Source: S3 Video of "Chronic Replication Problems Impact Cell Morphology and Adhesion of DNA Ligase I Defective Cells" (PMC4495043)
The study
The authors use 46BR.1G1 cells, an SV40-transformed human fibroblast line from a patient with a mutation in the replicative DNA ligase I. These cells carry low-level, replication-dependent DNA damage and constant activation of the checkpoint kinase ATM. The authors compare them with 7A3 cells, the same line stably expressing wild-type ligase I, and with control fibroblasts (GM847), and test whether DNA damage signalling influences cell shape, adhesion and migration.

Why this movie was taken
It shows the ligase I-deficient 46BR.1G1 cells; companion movies show control fibroblasts and 7A3 cells. No drug treatment is given in the caption, so the cells are probably untreated. Cells were seeded at low density and filmed with a 20x objective on an inverted microscope with temperature and CO2 control. Single greyscale transmitted-light view, apparently phase contrast; no fluorescent marker is mentioned. Frame interval, total duration and scale are not stated, and no clock or scale bar is visible in the frames seen. About half the frames seem to be repeats.

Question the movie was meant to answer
What shape do these cells have, and how do they move (speed, distance, directionality), when plated sparsely?

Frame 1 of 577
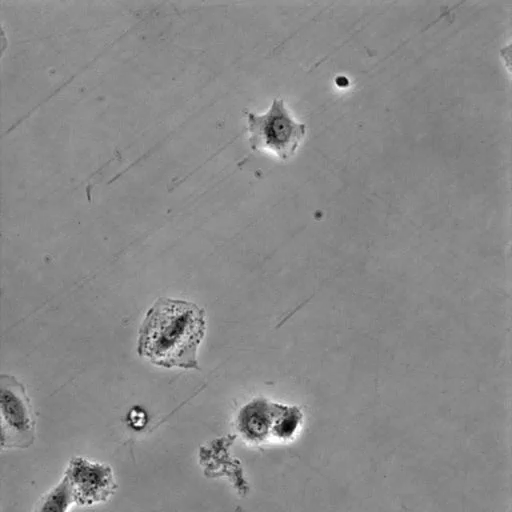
These are isolated human fibroblasts, each of which must move using its own adhesions and cytoskeleton. A migrating fibroblast normally pushes out a lamellipodium by Arp2/3-driven actin assembly, anchors it through integrin focal adhesions, then uses myosin II to pull the body forward and release the rear; Rho-family GTPases keep front and back distinct. In 46BR.1G1 cells, poor ligase I activity leaves Okazaki fragments slow to be joined, and the resulting damage keeps ATM active. The experiment asks whether that chronic nuclear signal reaches the machinery of shape and adhesion, and sparse plating lets each cell's own path be followed.

At the start the cells are attached but mostly lack the long spindle form of a typical polarised fibroblast. One cell is star-shaped, its edge curving inward between pointed corners, which suggests contractile tension between a few anchored sites. Another is broad and polygonal, spread thin and scattered with dark dots (vesicles, or small blebs and folds of its surface), with no obvious single front. Two touching cells are thicker and less spread, as their strong phase halo shows; they could be recent daughters or simply neighbours. The small round, refractile body is possibly a detached or dying cell. One frame cannot show speed or direction.

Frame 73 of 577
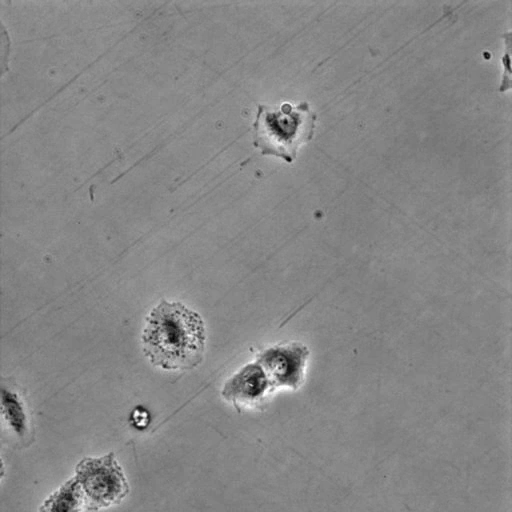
Over this interval the cells remodel their edges constantly, but most gain little ground: protrusion and adhesion are active, while a lasting front-rear axis is weak. The broad cell draws one corner into a short tail, then withdraws it and becomes nearly round without leaving its place. Probably Rac-driven protrusion around the rim is not held to one side, and contraction never releases a defined rear. Its dark dots vanish while it is drawn out and smooth, then return over the whole surface; so quick and complete a change suggests surface blebs or folds more than vesicle traffic. The star-shaped cell also keeps changing corners almost on the spot.

The touching pair is the exception: the two cells turn around each other, spread and shift nearly one cell width toward the broad cell, still in contact. One of them reaches the debris clump, draws it in against its body within about ten frames and probably engulfs it. Afterwards that cell carries a large rounded mass, dark with bright specks, pressed against its single nucleus, as a big phagocytic vacuole would be. The refractile body has neither moved nor changed, so inert debris is as likely as a dying cell. Without control cells here, none of this can be assigned to ATM.

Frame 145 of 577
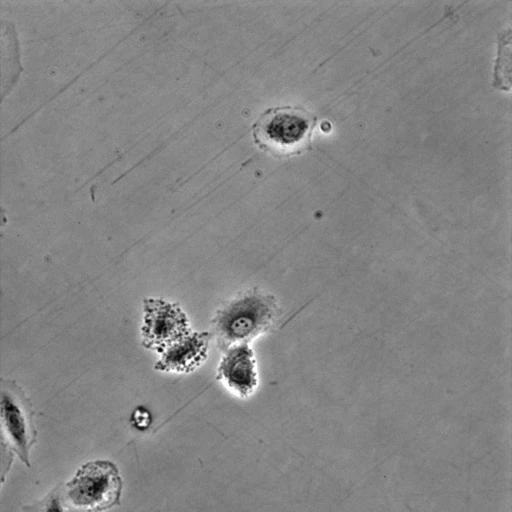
The broad granular cell divides, so its damage and ATM signalling do not stop this cell from completing mitosis. It pulls in its margin, stays a bright sphere for about six frames on a ring of fine retraction fibres, then splits into two. In many cultured cells, entry into mitosis loosens focal adhesions and builds cortical tension, and daughters then rebuild adhesions. Here both daughters soon flatten side by side. Their surfaces become covered in dark dots only after the split, which suggests blebbing during re-spreading rather than granules shared out at division. Part of this cell's earlier roundness may therefore reflect preparation for division rather than weak polarity alone.

The touching pair diverges in shape: the upper cell spreads thin, exposing its nucleus and nucleoli, while the lower one contracts into a thick body with a knobbly edge. Before it thickens, the lower cell clearly shows one nucleus indented by the rounded mass it acquired with the debris. The two keep a narrow contact and edge toward the new daughters, so adhesion between them may limit separation. The star-shaped cell loses its corners and becomes oval almost in place, again showing active edges without sustained travel.

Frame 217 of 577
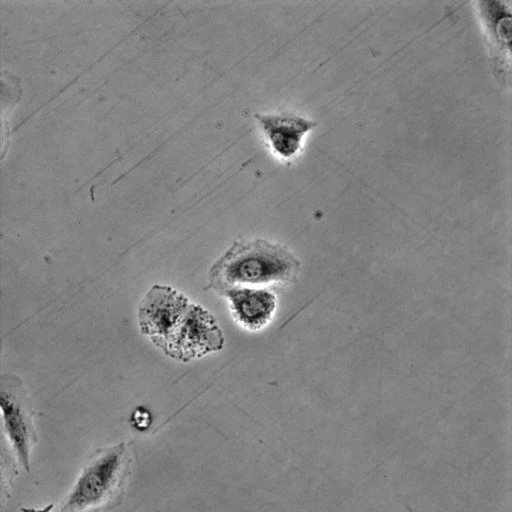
The touching pair now travels as a unit, about one cell width away from its old position. The upper cell spreads a broad, fan-shaped lamella on its free side, away from its partner, while the compact lower cell follows behind. Contact probably suppresses protrusion at the shared edge and biases Rac-driven actin assembly outward, giving the pair a front that single cells here often lack.

One daughter of the broad cell first stretches a thin sheet to the upper pair cell, its edge curving inward under tension, then loses contact and recoils. While it is stretched, it shows its own nucleus, apart from its sister's. The two then close up until both dark centres lie within one nearly continuous oval margin. No seam can be followed between them at the end, but tight apposition of two sisters is the likeliest reading, since division had left two separate bodies.

The former star-shaped cell contracts, then pulls out two corners almost in place. By contrast, the rounded cell near the lower edge elongates into a spindle, showing that this line can polarise, if inconsistently.

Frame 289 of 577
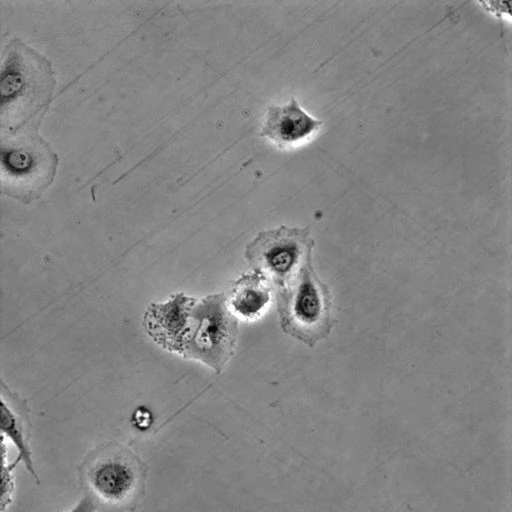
The upper cell of the touching pair divides, so a second cell here gets through mitosis despite its presumed ligase defect. It swings round its partner, draws in its broad lamella, stays a bright sphere on retraction fibres for only about four frames, then splits into two knobbly cells. These quickly flatten into thin daughters with clear nuclei, probably as integrin adhesions and Rac-driven protrusion recover. The pair's front was therefore short-lived, and the compact partner stays behind, narrowing and then rounding up; contraction or approaching mitosis could explain that.

The older doublet spreads smoothly with a seam running between its two nuclei, turns densely speckled, then leaves one half speckled and the other thin. A seam and independent behaviour both fit two apposed sisters. The dark dots come and go with spreading, so many are probably surface blebs or folds.

The spindle cell relaxes into a disc and the star-shaped cell still swaps corners, both nearly in place. Two cells at the left margin advance about half a cell width behind broad lamellae, so directed protrusion remains possible.

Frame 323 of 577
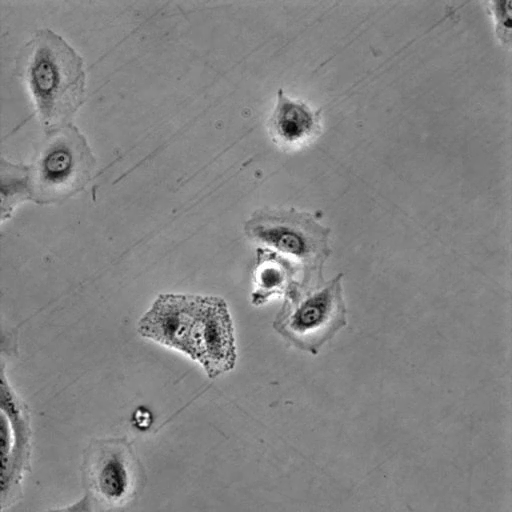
The compact partner tries to divide and fails. It rounds into a sharply outlined sphere tethered by retraction fibres and stays so for about ten frames, then elongates and blebs violently. Within a few frames two dark lobes face each other across a bright cleft, as if a furrow were closing, but the cleft vanishes and the lobes merge into one oval, then round, body. Probably chromosomes separated and the cleavage furrow regressed; ordinary delayed division or apoptotic blebbing explains the lobes' fusion less well. It ends small and refractile with ragged protrusions.

The two newer daughters move apart while a thin sheet still joins them. The upper one spreads a fan-shaped lamella on its outer side and its nucleus flattens, whereas the lower one becomes angular, pulled between a few anchored corners. In the older doublet, both halves become speckled, then one smooths and speckles again while the other stays dotted, and a seam shows between them, strengthening the case for two cells with quickly reversible surface blebs or folds.

The pair at the left margin advances over half a cell width behind broad lamellae, the most persistent travel so far. The star-shaped cell still reshapes on the spot, so motility varies greatly within this line.

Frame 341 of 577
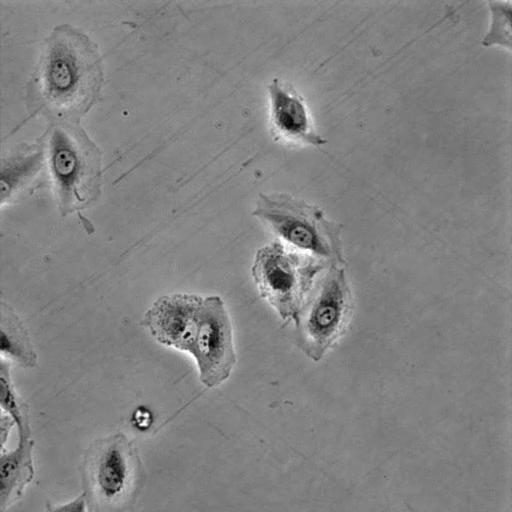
The compact partner re-spreads as one cell, which argues against terminal apoptosis and confirms that its two lobes did not become two cells. Its bright halo fades as the body flattens around a single dark centre, then a ragged, ruffled margin spreads between the two newer daughters. Adhesion and Rac-driven protrusion probably recover as in the true daughters, so this looks like mitotic exit after a regressed furrow; chromosomes are not visible to prove it. The thin sheet I assigned to the daughters may partly belong to this cell, because speckled lamella there becomes continuous with it.

The daughters' tips separate, then the upper daughter extends its outer lamella back toward its sister and they touch again. The older doublet smooths, re-speckles in both halves, then clears in one only; the sharp boundary now strongly supports two cells with independent surface activity.

The star-shaped cell narrows and grows a second pointed end opposite the first, but barely travels: elongation alone does not establish a front. The left-margin pair still edges forward behind broad lamellae.

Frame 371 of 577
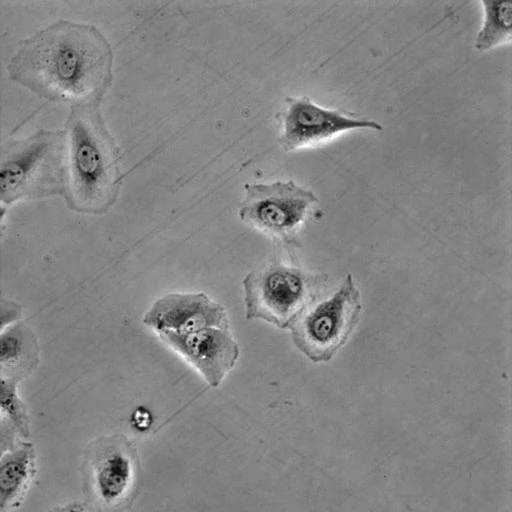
The compact partner finishes re-spreading as one cell, and two rounded nuclei, each with its own nucleoli, now appear beside its dark centre. It had one nucleus before it rounded, so the furrow that closed and reopened has most likely left it binucleate. Unrepaired replication intermediates could leave chromatin bridging the furrow, but this cell also carries the mass it probably engulfed at the start. In other cells, asbestos fibres trapped in the furrow can block cytokinesis and give binucleate cells [PMC5355243], so a mechanical cause is at least as plausible, and one cell cannot decide.

The upper daughter separates from its sister, abruptly retracts its long rear corner into a ruffled mass, then moves off behind its outer lamella, leaving fine fibres to the compact partner. Protrusion and rear release are coupled here, if briefly.

The former star-shaped cell becomes clearly asymmetric. Its narrow process grows outward while the body shifts only slightly, so this is an extended process, not a tail left by migration; its opposite end later broadens and ruffles.

In the older doublet, both cells speckle, then smooth together as their shared boundary turns. At the left margin, another cell rounds on retraction fibres, splits and re-spreads as two flattened cells, another completed division.

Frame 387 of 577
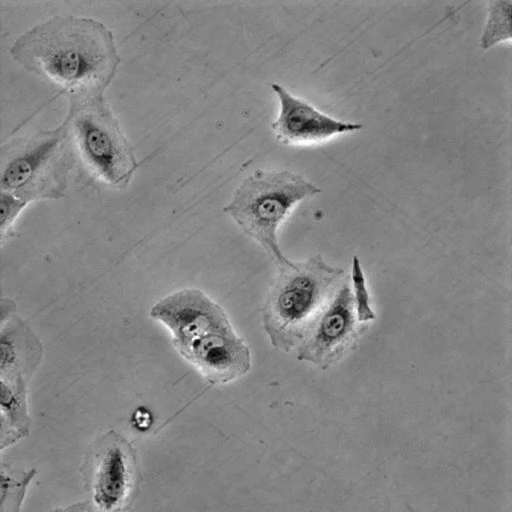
The upper daughter is now held back by its own rear: several fibres to the compact partner gather into one tapering tail, while its outer lamella widens and its nucleus barely advances. Actin-driven protrusion continues, but without adhesion release it probably builds tension, as the inward-curving side suggests. Earlier, rear retraction had freed it.

The compact partner spreads thinner, and its two nuclei, each with nucleoli, become plain. This fits failed cytokinesis better than mitotic slippage, which would usually re-form a single nucleus or scattered small ones.

The star-shaped cell shortens its long process while its opposite end narrows into a new corner; the body shifts slightly that way, so the process now behaves more like a retracting tail.

The older doublet roughens in both halves, and the lower half smooths first, again suggesting two cells, although their seam is no longer clear. The dark sliver reaching the lower daughter tumbles in too fast for these fibroblasts and shows no nucleus, so it is probably drifting debris.

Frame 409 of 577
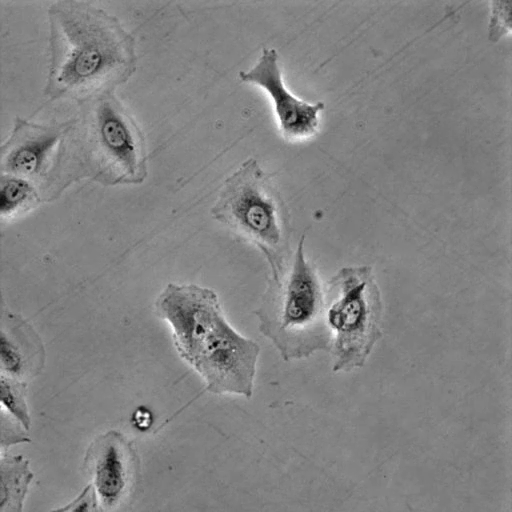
The star-shaped cell swaps its front and rear: its long process shortens to a blunt, ruffled end while the opposite corner lengthens and fans into a forked lamella. The nucleus hardly shifts, so this is so far a change of polarity, with little net travel.

The compact partner pulls away from the lower daughter and polarises, with a pointed process at one end and a broad lamella at the other. Its two nuclei now lie in line along that axis, so being binucleate evidently does not prevent polarisation.

The upper daughter loses its outer corner, narrows its lamella, and its nucleus slips slightly back, so protrusion is not outpulling the anchored tail.

The lower daughter gathers the dark sliver from its edge to beside its nucleus, probably by rearward actin flow or engulfment, which supports debris.

Both cells of the older doublet speckle heavily, then smooth and spread within one margin. Their two nuclei stay distinct, each with its own nucleoli, even while no seam is visible between the cells.

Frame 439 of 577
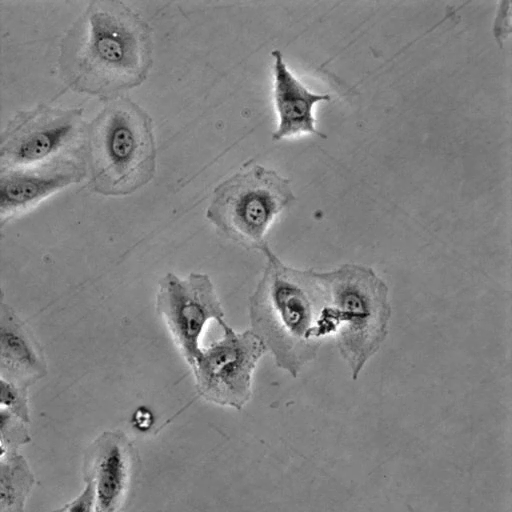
The older doublet finally opens along its middle: a narrow bright slit forms, shrinks, then widens into a hole with one nucleus on each side, while bridges still hold at both ends. The slit runs where a seam showed earlier, so two apposed sisters are probably contracting while anchored and pulling a weak junction apart.

The upper daughter's rear fibres draw into one short tether, yet its margin spreads all round and its nucleus hardly moves, so its front has been lost rather than freed. The compact partner likewise retracts its pointed process, re-spreads and rejoins the lower daughter. Its two nuclei sit close together with a dark, rounded body between them, possibly the mass it took in with the debris.

The newer debris, now larger, spans both cells, so it probably lies on their surfaces and was not engulfed.

The star-shaped cell's forked lamella collapses, then it passes from compact to spindle to four-cornered almost in place. Its polarity swap did not become migration.

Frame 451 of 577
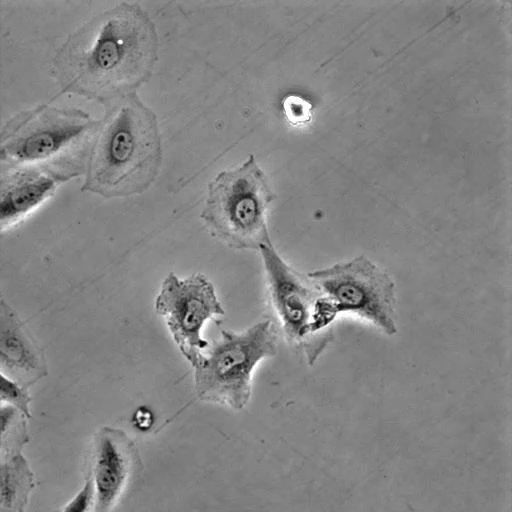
The older doublet pulls itself apart into what now look plainly like two cells. The upper one contracts to a compact body held by many fine retraction fibres and a few strands to its neighbour, probably because myosin tension exceeds its adhesion. It then quickly re-spreads with a speckled, ruffled margin, each cell keeping one nucleus. The outer bridge is gone and contact remains only at the other end. The lower cell meanwhile spreads toward the compact partner.

The star-shaped cell keeps its anchored corners, then within a single frame becomes a small refractile body on the same spot. Unlike the mitotic cells here, it leaves no retraction fibres, so sudden detachment or death is at least as likely as mitotic rounding until it divides or re-spreads.

The compact partner withdraws its broad sheet and becomes a tapered spindle. Its dark-tipped process ends at the upper daughter's margin, so the tether I called the daughter's tail is at least partly the partner's own. The lower daughter draws in its long corner, its edge arching under tension; the debris between them folds and shifts, consistent with surface attachment.

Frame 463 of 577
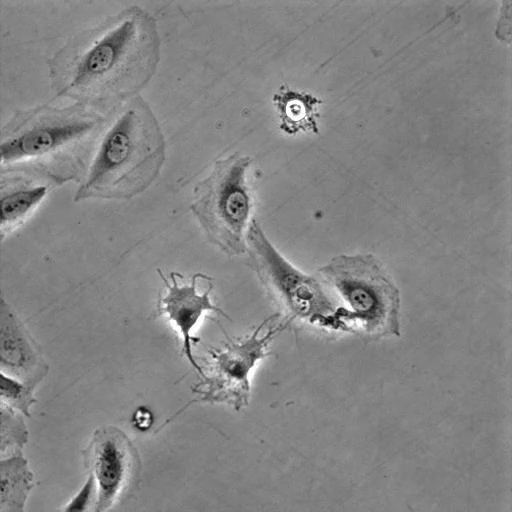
The two cells of the older doublet lose their spread shape one after the other, probably because contraction outpaces adhesion. The upper cell first smooths and re-spreads, then draws its margin in, leaving branched, thin fibres and a long tail toward its sister. The lower cell is still extending toward the compact partner when its own lamella collapses into similar fingers. Each darkened body now lies apart, which firmly supports two cells. Such near-synchronous retraction in likely sisters could mark approaching mitosis, but a shared stress response is equally possible.

The former star-shaped cell becomes a smooth sphere without retraction fibres, then quickly grows a ring of dark knobs around a shrinking bright centre. No daughters appear; apoptosis fits well, though blebbing re-spreading, as in the compact partner earlier, is not excluded.

The compact partner broadens its process as the upper daughter shifts slightly away. As it thins, a third rounded body appears beside its two nuclei: smooth, refractile and without nucleoli, so a vacuole, probably holding the debris it took in early on, is likelier than a third nucleus. The lower daughter trades its stretched corners for a rounder lamella.

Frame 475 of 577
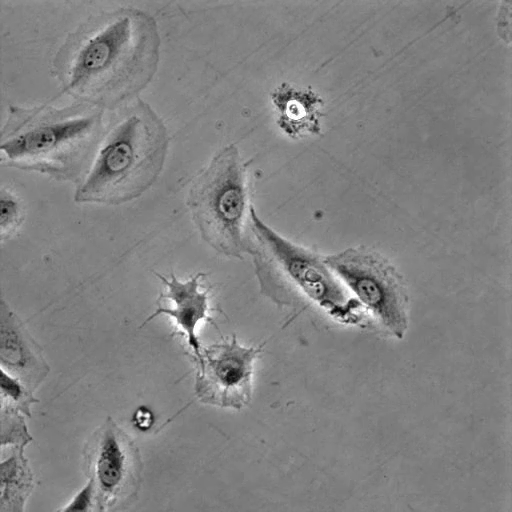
The two cells of the older doublet pass through a complete spread-and-collapse cycle, which suggests their contractile and protrusive machinery is oscillating, possibly through alternating RhoA-myosin and Rac activity. The lower cell re-spreads first; the upper follows, with dark knobs that smooth as its margin flattens. Both then contract again into dark bodies with spiky margins, and the lower cell loses its reach toward the compact partner. The lower cell's clear nucleus and nucleoli when spread argue against the approaching mitosis I suggested. Earlier speckling was probably often the re-spreading phase of weaker cycles.

The compact partner instead builds a thin lamella toward the space the lower cell vacated, perhaps because contact no longer restrains protrusion there. Its two nuclei and the smooth, vacuole-like body stay packed together. The lower daughter narrows alongside it into a pointed spindle.

The former star-shaped cell stays shrunken, its bright centre ringed by ragged dark knobs. With no daughters or re-spreading, apoptosis becomes more likely.

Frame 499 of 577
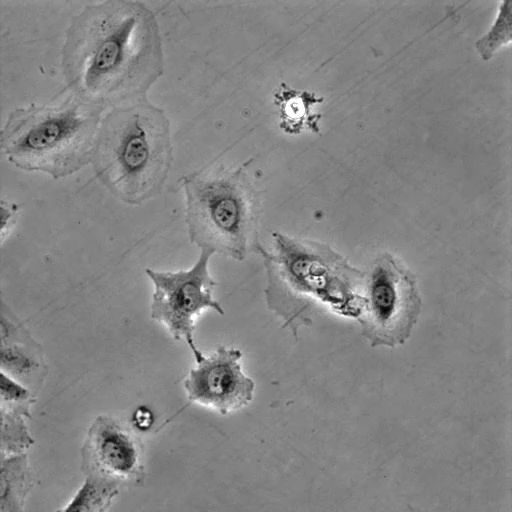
The older doublet shows that each cell runs its own contraction cycle, which weakens my suggestion of a shared stress response. The lower cell re-spreads until its nucleus and nucleoli are clear, collapses into spiky fibres, then flattens again behind a ruffled margin. Its sister stays contracted for most of that time, then opens slowly into a cornered star. Alternating RhoA-myosin tension and Rac-driven protrusion remains a plausible driver. Each cell returns to nearly the same place, so this activity gives little travel. A dark tether still joins them, while the upper cell extends a process to the upper daughter.

The compact partner's tapered process detaches from that daughter and shortens as its side lamella widens; its two nuclei and smooth vacuole-like body are unchanged. The lower daughter shifts slightly outward and rounds its lamella, drawing the debris into strands between them.

The left-margin cells keep advancing; one loses its pointed rear as its nucleus moves about one nuclear width. The shrunken former star-shaped cell loses some of its ragged fringe without re-spreading, further favouring death.

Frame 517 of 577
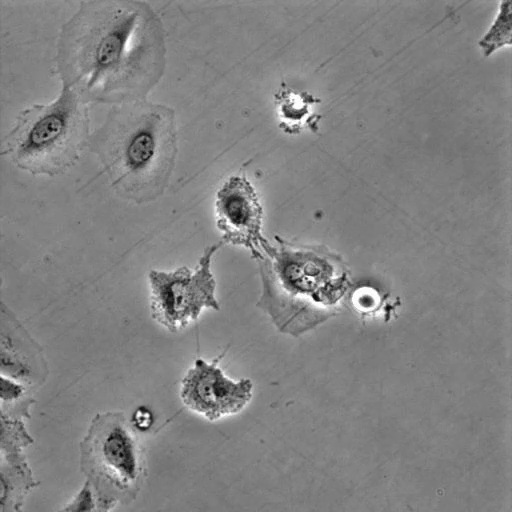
The two daughters of the travelling pair's upper cell both give up their spread shape, the lower one first. It darkens and narrows inside a thinning sheet, then rounds abruptly into a bright sphere, leaving knotted dark fibres where its outer margin had been. Mitotic entry is the likeliest reading, because fibres of this kind mark retained adhesions; detachment or death would need it to stay round or shrink.

The upper daughter follows: its nucleus darkens, and its lamella shrinks to a knobbly rim with strands to the compact partner and the older doublet. Sisters of the same age rounding together suggests a shared cell-cycle schedule rather than the contraction cycle of the older doublet. The partner itself widens its side lamella, its two nuclei and vacuole-like body unchanged.

In the doublet, the tether parts, the lower cell reaches back and reconnects, then it contracts into spikes and re-spreads as the link thins to a thread. My "tether still joins them" was a contact that breaks and re-forms.

The former star-shaped cell's bright centre finally darkens in part without re-spreading, consistent with late death.

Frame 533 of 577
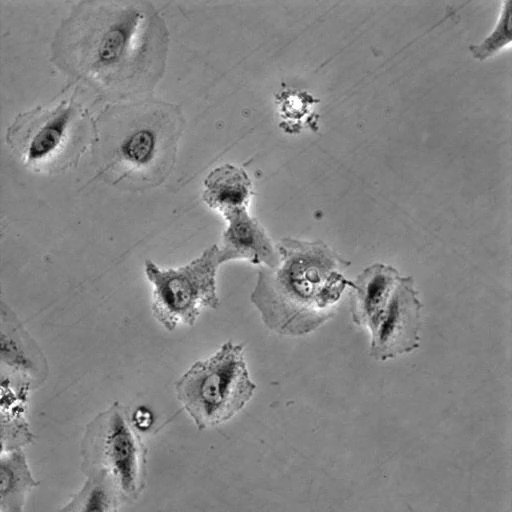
Both daughters born near frame 260 now divide almost together, so these cells can complete another cycle despite their presumed ligase defect. The lower daughter's sphere elongates, becomes knobbly, then flattens into two dark-centred bodies side by side. About five frames later the upper daughter, rounded on retraction fibres, splits into two bodies across a bright cleft. Its lower progeny re-spreads along the retained links to the doublet and the compact partner, probably using remaining adhesions as guides; the other opens a ruffled fan on the opposite side.

The older doublet, born much earlier, has not divided again: its lower cell merely re-spreads and the thread between them is lost. Checkpoint delay could explain this, but so could ordinary variation. The partner keeps its two nuclei without dividing. At the left margin a cell collapses straight into a refractile, knobbly heap; with no smooth sphere first, death is likelier than division.

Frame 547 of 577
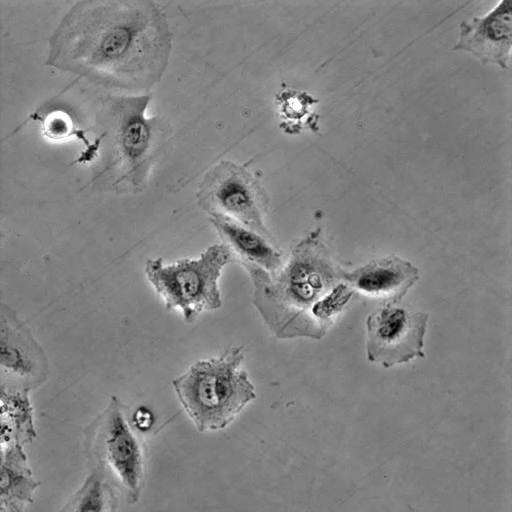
The two late divisions now look complete. Beyond the compact partner, the lower daughter's progeny slide past each other and separate across open substrate, one a spindle still touching the partner, the other a small cornered sheet. The upper daughter's progeny also flatten, each with one clear nucleus, and a bright seam divides them. Adhesion probably recovers unevenly, giving sisters different shapes from the start.

In the group of three broad cells, one first narrows, then abruptly rounds into a smooth, bright sphere on two knotted retraction fibres. Mitotic entry is likely, though detachment is not excluded; its neighbour pulls out a corner.

The older doublet's lower cell narrows to a spindle and re-spreads in place, another contractile cycle without travel. The partner keeps two nuclei with clear nucleoli beside the smooth, bright body, whose lack of nucleoli fits a vacuole. By contrast, the cell at the upper right margin advances behind a ragged lamella, bringing its nucleus into view. The former star-shaped cell is unchanged, supporting death, and the collapsed left-margin cell stays a knobbly heap.

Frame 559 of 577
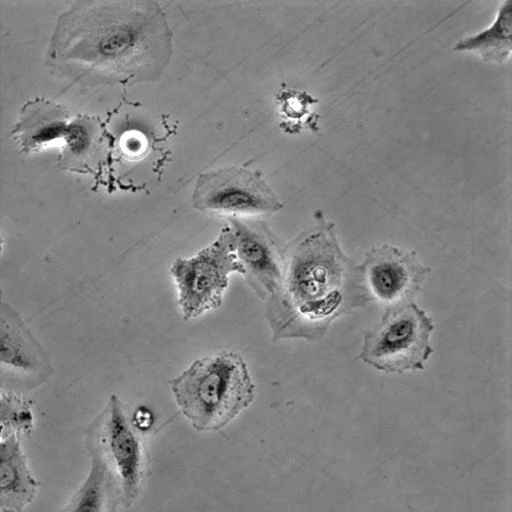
A cell in the group of three broad cells completes mitosis, and its neighbour rounds up soon after. The first cell's smooth sphere persists for half the interval, then abruptly elongates into a refractile body and resolves into two dark-centred cells that start spreading a ruffled margin, which confirms mitotic rounding. The neighbour's thin sheet splits into strands and retracts quickly, probably as focal adhesions disassemble and myosin-driven cortical tension rises. It becomes a bright sphere that then stays put. Branched, beaded fibres mark its former edge, where adhesions held. Mitotic entry is likely, but no daughters are visible yet.

The upper daughter's progeny separate further, one acquiring a taut, straight edge beside the widening gap. The older doublet's upper cell withdraws its outer corners and shifts about half a nuclear width toward the other progeny, becoming densely knobbly, so contraction here brings slight displacement. The upper-right cell replaces its ragged lamella with a pointed taper and an inward-curving edge; its advance was not sustained.

